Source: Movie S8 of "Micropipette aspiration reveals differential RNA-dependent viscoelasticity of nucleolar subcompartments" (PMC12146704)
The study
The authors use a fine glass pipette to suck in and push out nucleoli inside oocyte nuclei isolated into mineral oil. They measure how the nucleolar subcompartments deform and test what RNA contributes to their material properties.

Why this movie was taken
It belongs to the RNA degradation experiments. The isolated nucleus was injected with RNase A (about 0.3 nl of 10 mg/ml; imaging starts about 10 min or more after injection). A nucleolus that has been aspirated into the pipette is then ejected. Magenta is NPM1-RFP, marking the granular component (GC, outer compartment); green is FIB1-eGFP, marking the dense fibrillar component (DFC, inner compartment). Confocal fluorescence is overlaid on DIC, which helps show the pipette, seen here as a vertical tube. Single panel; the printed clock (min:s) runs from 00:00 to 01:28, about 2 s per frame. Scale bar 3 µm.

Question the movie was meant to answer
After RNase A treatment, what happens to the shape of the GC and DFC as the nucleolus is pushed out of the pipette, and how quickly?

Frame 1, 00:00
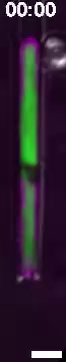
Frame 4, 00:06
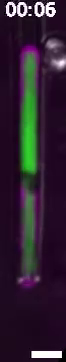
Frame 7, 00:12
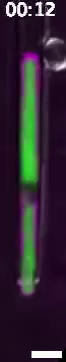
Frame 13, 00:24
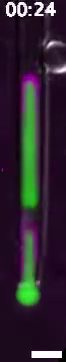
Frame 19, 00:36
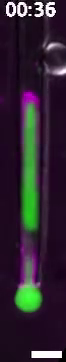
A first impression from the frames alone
Marker-poor material travels with the nucleolus and ends as a persistent notch in the DFC, possibly a third phase. Seen: a dark zone poor in both markers separates the DFC segments from the start and moves with them. As the gap closes (about 01:00) a FIB1-poor patch appears at the bead's mouth-facing edge. It becomes a side crescent by 01:04 and a wedge or notch by 01:20, still present but smaller at 01:28. Known: these markers do not label fibrillar core, rDNA, vacuoles or nucleoplasm. Inference: the same material may be carried through and expelled to the DFC surface, as a separate phase would be. If it is fibrillar core, RNase A loosened the DFC and GC but left a slower or immiscible compartment. Trapped nucleoplasm is the plain alternative.

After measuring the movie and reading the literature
Unlabelled nucleolar material may reach the surface
In one RNase-treated nucleolus, a dark plug between two pieces of the green inner compartment reaches the pipette mouth just before a lasting dark notch forms on the ejected green bead; the plug and notch may be the already known innermost compartment (the fibrillar center), but nothing in the movie labels it and their identity with each other is inferred.

Three tests this idea needs cannot be run on these files: a label for the fibrillar center (FC), a tracer or z-stack linking gap to notch, and a matched untreated ejection. A fourth, volume matching, did not support simple carriage: the gap is about 2.5-2.9 um3 early and mostly 3.4-5.4 um3 later, the notch about 1.0-2.7 um3.

Xenopus nucleoli have an NPM1-rich outer layer (GC), a FIB1-rich middle (DFC) and an FC that neither marker labels. In this one nucleolus a dark gap travels between two DFC pieces and closes at the mouth by frame 32 (kymograph). It is poor in both markers in frames 1-4; from frame 7 NPM1 signal is present, mostly in its lower half. Frames 5-6 are a focus excursion.

The notch is real in this plane. From frame 33, green on the notch flank is 0.40-0.62 of the ring median in 11 of 12 measurable frames, while a control sector stays at or above 0.79. The opposite edge lacks the step, and NPM1 is weak over the notch in the four frames measured near the end. The earlier patch at frames 29-32 (0.68-0.76) is less secure, because frame 11 gave 0.73 before the gap arrived. Shrinkage by the last frame is not supported.

Of four other movies, none repeats the whole gap-to-surface-notch event. Untreated S4 shows a gap followed by an enclosed hole. RNase-treated S9 shows a domain poor in both markers at the DFC surface for over 8 minutes, with little NPM1 cover, but in contact with the pipette. RNase-treated S7 shows marker-poor voids, mostly interior, inside rapidly fusing DFCs.

The paper calls low-FIB1 puncta FC, and its Fig. 4G shows gap and notch uncommented. Known FC is thus the simplest identity, at about 55%; that gap and notch are the same FC material is about 40%. A mixed gap of GC plus FC, trapped nucleoplasm, or a tilted bead remain open. Whether RNase causes surfacing is untested.

FC movement to the nucleolar edge after transcription block is known (PMC5708645), as is a proposed surfactant role of nascent rRNA at FC surfaces (PMC10630424). What is left as new is one unlabelled ejection event. I score it a new case of a known kind, worth one labelled z-stack experiment.

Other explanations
1. Trapped nucleoplasm or buffer (about 20%). For: gap R near background in frames 1-4; nucleoplasm lines the non-wetting wall (Fig. S2); notch lacks NPM1. Against: gap G 39-60 exceeds surroundings 4-11, although out-of-focus DFC could cause that; a notch lasting about 24 s in a DFC reported to round up at once is unexpected; S9 void green is well above nucleoplasm.
2. Gap and notch unrelated; notch is a tilted or out-of-focus edge, or old and new DFC not yet merged (about 25%). For: bead drifts and turns, intermediate G, weak earlier low patches (ratio 0.73 at frame 11), no z-stack, volumes not conserved. Against: control sector stays at or above 0.79 while notch is 0.40-0.62; NPM1 rim missing; crescent G about 100-120 is below the earlier DFC ring median of about 185.
3. GC neck between pinched DFC plugs (about 12%). For: NPM1 42-59 above background in lower gap from frame 7; the paper shows GC fission (Fig. S2D). Against: frames 1-4 nearly free of NPM1; notch poor in NPM1. A mixed gap (GC plus FC) would fit both and would explain the larger gap volume.
4. Compression or chroma artefact (under 3%): lasts from frame 33 to 45 and appears in Fig. 4G.

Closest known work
Nearest: PMC12146704 (source, opened). Same nucleoli; FC named as FIB1-poor phase that enters the pipette. Not described: its passage and possible exposure during ejection after RNase.
PMC5708645 (opened): actinomycin D makes FCs gather, fuse and move to the periphery as caps over hours in human cells, labelled with UBF and histone. Same: FC at the surface when rRNA synthesis stops. Differs: labelled, slow, attributed to chromatin, no pipette or RNase.
PMC13743745 (opened in part): Pol I inhibition reorganises FC and DFC into caps in human cells.
PMC10630424 (opened in part): theory and FC sizes; nascent rRNA as surfactant at FC surfaces.
PMC9058542 (opened in part): nuclear RNase L alters nucleolar structure; no FC detail in passages read.
PMC13228488 (opened in part): oocyte nucleolar layers; no RNase test found.
PMC8096216 (title and abstract only): yeast rDNA as a polymer-polymer condensate.
Left as new: one unlabelled event in which a FIB1-poor plug precedes a surface notch poor in NPM1 during ejection after RNase.

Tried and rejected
First gap finder returned wrong rows; replaced by a check. A radial script crashed after frame 31; replaced by checks. Octant areas are inflated by the neck at the mouth. Fits at frames 9 and 44 discarded. Volume matching did not show conservation: gap 2.5-5.4 um3 through most frames, notch about 1.0-2.7 um3. Early-onset claim for the patch weakened: earlier frames show similar dips. Shrinkage by frame 45 not supported. S4 interior minima and the truncated S4 run list used only as visual support. S7 "edge" voids include false regions from touching DFCs, so no edge fraction is claimed.

